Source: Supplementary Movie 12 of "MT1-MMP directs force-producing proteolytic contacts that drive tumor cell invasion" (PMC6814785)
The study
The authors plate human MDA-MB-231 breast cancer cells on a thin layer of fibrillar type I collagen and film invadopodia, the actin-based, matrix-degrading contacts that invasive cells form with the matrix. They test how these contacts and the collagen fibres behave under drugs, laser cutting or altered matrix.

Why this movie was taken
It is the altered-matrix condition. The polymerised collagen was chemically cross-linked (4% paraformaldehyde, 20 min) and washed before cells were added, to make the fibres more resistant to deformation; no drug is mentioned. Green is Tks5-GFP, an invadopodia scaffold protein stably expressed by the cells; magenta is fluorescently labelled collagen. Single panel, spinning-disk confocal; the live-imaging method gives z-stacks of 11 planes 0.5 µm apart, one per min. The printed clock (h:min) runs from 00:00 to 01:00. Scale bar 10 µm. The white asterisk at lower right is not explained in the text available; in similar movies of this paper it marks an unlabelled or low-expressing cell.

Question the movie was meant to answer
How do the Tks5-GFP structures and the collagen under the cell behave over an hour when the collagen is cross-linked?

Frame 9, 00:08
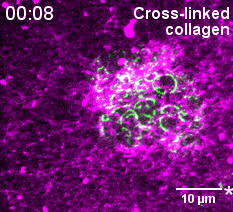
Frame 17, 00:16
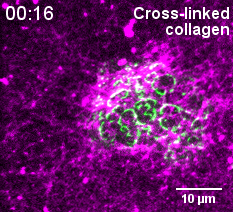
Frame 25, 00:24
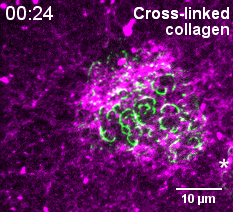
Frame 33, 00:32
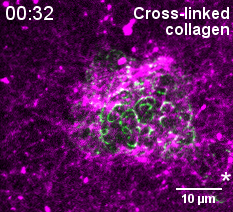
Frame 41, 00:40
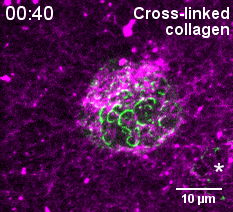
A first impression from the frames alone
Several rings lose the wall facing the future retreating side first, some before the edge reaches them. Seen: by about 00:29-00:30 the 5-µm ring keeps mainly its cell-centre-facing segment, the paired loops keep their inner walls and lose their outer ones, and the central ring opens on its asterisk-facing side (from 00:22-00:28). The main retreat of that flank comes later (00:30-00:48), and the central ring was still several micrometres from the edge. Three contacts opening with the same orientation suggests a cell-wide polarity rather than random breakup. Inference: a gradient in contractility, membrane tension or lipid signalling may dismantle invadopodia walls ahead of rear retraction, so ring opening could predict where the cell will leave. The notes describe each loss singly, not the shared direction.

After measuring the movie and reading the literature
Ring contacts fade on the cell's withdrawing side
In one cancer cell on stiffened collagen, the matrix-degrading contacts near the withdrawing side fade more than those near the advancing side, and two of three named rings open that way before the edge arrives, but the fading accompanies movement already under way and was not found in two comparison cells.

Two tests the claim needs cannot be run: other z-planes, to exclude tilt, and a second cross-linked cell. A third, shared ring direction, came out against it: 16 detected rings do not open in one direction (Rbar 0.28, p 0.29), although an artificial one-sided erasure is recovered (Rbar 0.55).

What is seen is narrower. Of the three rings named, two clearly lose the wall facing the flank that later retreats. In the 5-µm ring the outward-to-inward Tks5 ratio falls from 1.08 to 0.42 between minutes 9 and 29, with a partial recovery; in the central ring from 0.96 to 0.67. The loop on the flank weakens, recovers and then dims on both sides. The walls were 3.3, 8.8 and 3.9 µm from the Tks5 edge, so they did go before the edge came. Drift, repeats and bleaching do not explain this.

My first version put the loss in a thin edge band common to any flank. A depth-matched test changes that. At 2-3 µm from the edge, retention is 0.98 on the left and 0.55 on the right, and in the next window the difference reaches 5-7 µm (0.95 against 0.79). The loss is one-sided.

But it accompanies movement rather than forecasting it. The cell's centre had shifted about 3 µm by minute 28. Contacts at the current rear are lost more in 7 of 8 overlapping windows; measured along the next movement, in 2 of 5, both when current and next directions nearly coincide. Early on, when the cell moves down before turning left, loss follows the current direction, not the next. The limitation is that the footprint comes from the same Tks5 channel as the rings.

The pattern did not repeat in 2 of 2 other films: greater rear loss appears in 1 of 8 windows with GM6001 and 0 of 8 untreated, where two windows go the other way. Those cells are imperfect controls, one nearly still, the other with expanding rings. I claim nothing beyond this one cell.

The paper shows the cell in Fig. 8c and analyses clearance, elongation and expansion only; Supplementary Figure 7 adds stiffness and fixed-cell collagen cleavage. The nearest opened paper, PMC10006204, ties invadopodia loss to migration in melanoma cells on gelatin; the side bias of ring walls here is what remains.

Best reading: contacts fade on the side being withdrawn, about 60%. The cause is untested; tension, contractility and lipid signalling are conjecture. A predictive polarity is about 12%.

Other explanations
1) Reader's reading: cell-wide polarity that dismantles walls ahead of retraction and predicts it. For: 2 of 3 rings open that way before the edge arrives; one-sided loss reaches 5-7 µm in fr 21->33; along next movement 2 of 5 windows are significant, and a check gives mean cosine to next rear 0.26. Against: 16 rings not aligned; movement already begun; loss follows current, not next, direction when they differ; those 2 windows have current and next directions nearly equal; 0 of 2 other films. About 12%.
2) Tilt or lift-off of the flank. For: green peak dip at fr 33-38, both loop walls dim together. Against: the inward wall of the 5-µm ring stays bright at fr 28-30. Needs z-planes; not excluded. About 15%.
3) Random turnover only, with rings picked after the fact. For: ring directions not significant. Against: depth-matched one-sided loss. About 8%.
4) Collagen rupture, as in Fig. 2c. Against: wall collagen ratios scarcely change. About 3%. Bleaching, drift or repeats: about 2%.

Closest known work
Nearest opened: PMC10006204 (passages): in melanoma cells invadopodia loss coincides with cortactin/Pyk2 moving to nascent adhesions and with invasion-migration switching. Same: contact loss tied to movement. Differs: dot-like invadopodia on gelatin, no rear-facing order. Left as new: side-biased loss of ring walls toward the current rear on cross-linked collagen, one cell.
PMC6814785 (source, opened passages): same rings, no directional analysis. PMC3827903 (passages): crescent actin rings oriented to resorption direction in fixed osteoclasts. PMC5765046 (passages): podosome rosettes disassemble or split, largely within 5 µm of the periphery. PMC5773524 (passages): invadosome motility needs liprin-a1. PMC5070766 (abstract only): sealing zones disassemble when osteoclasts migrate. Searches 23-26 and 31-33 found no report of invadopodial rings opening toward a future rear.

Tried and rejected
The claim of a strict 4-µm edge band: not upheld in the second window. First ring detector missed the 5-µm ring and its footprints failed in the other films; redone in a check. Plain mask merges the neighbour after fr ~30; masked thereafter. Loss vectors are noisy: with fr 15->35 the 5-µm ring's vector is 79 deg because the remaining wall also goes. Earlier window fr 3->15 has nominal alignment (Rbar 0.47, p 0.03) pointing up, opposite the downward movement of that time and not toward the next rear (cosine -0.25); fr 39->51 Rbar 0.43, p 0.05, toward the current rear. A persistence gradient of similar size exists at fr 5->17 (-0.028 [-0.049,-0.006]), so it is not specific to the claimed window. P values uncorrected over 12 windows. Not runnable: z-plane check, RhoA or PI(3,4)P2 sensors, a second cross-linked cell.

